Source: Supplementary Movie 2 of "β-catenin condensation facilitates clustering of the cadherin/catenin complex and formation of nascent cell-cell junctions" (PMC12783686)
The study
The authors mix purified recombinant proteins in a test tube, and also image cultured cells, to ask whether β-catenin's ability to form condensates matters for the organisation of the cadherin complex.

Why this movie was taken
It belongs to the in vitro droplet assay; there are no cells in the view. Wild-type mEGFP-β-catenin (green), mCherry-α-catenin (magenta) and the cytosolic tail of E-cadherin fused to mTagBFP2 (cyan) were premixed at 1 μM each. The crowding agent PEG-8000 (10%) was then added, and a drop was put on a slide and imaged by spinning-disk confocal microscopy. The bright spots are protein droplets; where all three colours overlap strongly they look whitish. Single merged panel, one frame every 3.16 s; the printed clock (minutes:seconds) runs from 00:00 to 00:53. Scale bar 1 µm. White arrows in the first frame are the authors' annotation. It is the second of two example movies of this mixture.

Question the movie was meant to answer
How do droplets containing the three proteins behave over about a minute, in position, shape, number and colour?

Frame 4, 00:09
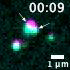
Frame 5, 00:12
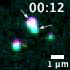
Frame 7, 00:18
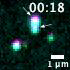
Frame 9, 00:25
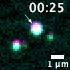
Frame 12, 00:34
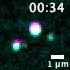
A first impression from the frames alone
Fusion may be caught inside a single frame, between the β-catenin/E-cadherin exposures and the α-catenin exposure. At 00:22 β-catenin and the E-cadherin tail still mark two lobes and reach the mobile end. α-catenin is already one compact, broad patch between the lobes, close to where it sits in the fused body at 00:25. If the channels are exposed in turn with α-catenin later, the droplets collapsed within the delay between channels, which is shorter than the 3.16 s frame interval. That would lower the upper limit on fusion time and fit a fluid condensate. Alternatively, α-catenin may have gathered briefly at the neck between two β-catenin/E-cadherin lobes. The movie shows the mismatch; the fast collapse is inference.

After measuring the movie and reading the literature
Colour mismatch is probably motion between exposures
Just before two protein droplets merge, the colours show different shapes, most likely because the colours were photographed one after another while a droplet moved, and this does not show that merging finished between two exposures.

The cause cannot be tested directly: I found no exposure order, and raw data are on request only. What follows rests on one event in movie 2 and one in movie 1.

A mobile droplet meets a nearly stationary one; by 00:25 they form one round body. At 00:22 the colours disagree. The reader proposed that fusion happened between colour exposures.

The disagreement is real. After offset correction, the upper edge of the β-catenin/E-cadherin signal lies 5.6 px (~0.45 µm) beyond α-catenin, against 0-2.1 px in the six other frames from 3 to 9. Two of two stationary droplets hold their offset.

Two details change. The far lobe is mainly E-cadherin tail: E 129-178, β only 5-67 in its unsaturated rows. And α-catenin is not yet in the fused outline: its lower edge is 1.7-2.3 px short of the next frame at five of five intensity levels, and its area is smaller at four of four. Against my reading, α is at its roundest so far at the lowest level, and its lower edge had moved about 1 px. Overlap of two unmerged droplets is my preferred reading (~0.65); a collapse just under way is not excluded.

The likely cause is motion between sequential exposures. The upper-edge path in frames 3-9 is smoother if α came after E/β: six of six intervals for β+E (p 0.016), five of six for β (p 0.047). This is one droplet with dependent steps, and four intervals without frame 8 cannot be conclusive. Centroid tests were indecisive and whole-window correlation uninformative. Colours also split on separate moving droplets in two of two in vitro movies, and movie 1 at 00:15 shows an E/β tail without α one frame before its round body. The reader was probably right about timing. A completed collapse inside one frame is not supported; fusion remains bounded by about one frame interval.

The paper uses this event for liquid-like fusion; Fig. 1E prints the same frame with its cyan cap, without remark in the passages read. Supplementary Fig. 1 shows no fusion. Artefacts from sequential colour acquisition are known (PMC13377594). Other condensates fuse in ~30 ms to ~2 s at 3 µm radius (PMC8514506), so sub-3 s merger would be ordinary. Nothing biological is left as new.

Practical lesson, for these two movies only: colour differences on moving droplets should not be read as composition or neck enrichment. Exposure timestamps or simultaneous detection would settle it. The 70 px, compressed, core-saturated crop limits every measurement.

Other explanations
1. Reader's version, collapse between E/β and α exposures of frame 8 (~0.15, mostly as a collapse begun but not finished). For: α one patch, roundest so far at level 70, lower edge ~1 px down, α probably later. Against: lower edge 1.7-2.3 px short of frame 9 at 5 of 5 levels; smaller area at 4 of 4 levels. Completed fusion is unlikely; onset is not excluded.
2. α gathers briefly at the neck (~0.04). For: α patch below the E lobe. Against: unmixed β largely stops near the α edge (18.0 v 19.6), so E is the odd channel.
3. Transient E-rich, β/α-poor lobe, real demixing (~0.05). For: cyan lobe. Against: gone one frame later; a similar E-rich patch appears on a separate moving droplet in movie 1 frame 4. Not directly excluded without simultaneous imaging.
4. Fixed chromatic misregistration only (~0.01). For: ~2 px permanent offset. Against: 5.6 px extra in one frame; static droplets unchanged.
5. Compression/saturation (~0.03). Distorts the core and ~2 px edges; cannot make a 5.6 px split that Fig. 1E also shows.

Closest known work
PMC13377594 (opened by passages), nearest for the cause: sequential multicolour acquisition in spinning-disk ISM gives spatiotemporal chromatic artefacts. Different sample and instrument. Left as new: only that these two movies show it.
PMC12783686 (source, opened by passages): same event, reported as fusion; no channel lag in passages read.
PMC8514506 (opened by passages): condensate fusion ~30-1774 ms at R = 3 µm, scaling with R. Different proteins; makes sub-3 s fusion ordinary.
PMC11460698 (opened by passages): β-catenin condensates in 10% PEG-8000; no coalescence timing in passages returned.
PMC10474303 (title/abstract only): LEF1/β-catenin condensates.

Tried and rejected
Whole-window correlation of α(n) with G(n−1), G(n), G(n+1): static droplets dominate; uninformative. Centroid path permutation over six orders: α late leads in most but not all sets, and one β point is mis-tracked. Exact E and β in the saturated core: not recoverable. Top edge of E alone: undefined in the final frames. My first statement that α is 'just as compact' in frames 5-6 holds at levels 110-190 but not at 70, and the lower edge is not strictly unchanged at frame 8; both corrected. Movie 1 fraction outside final outline at frame 6 (α 0.13, β 0.19, G 0.17): expected direction but small, and the mask includes arrow pixels. Bleaching not pursued: it cannot displace one frame. Exposure delay could not be obtained.

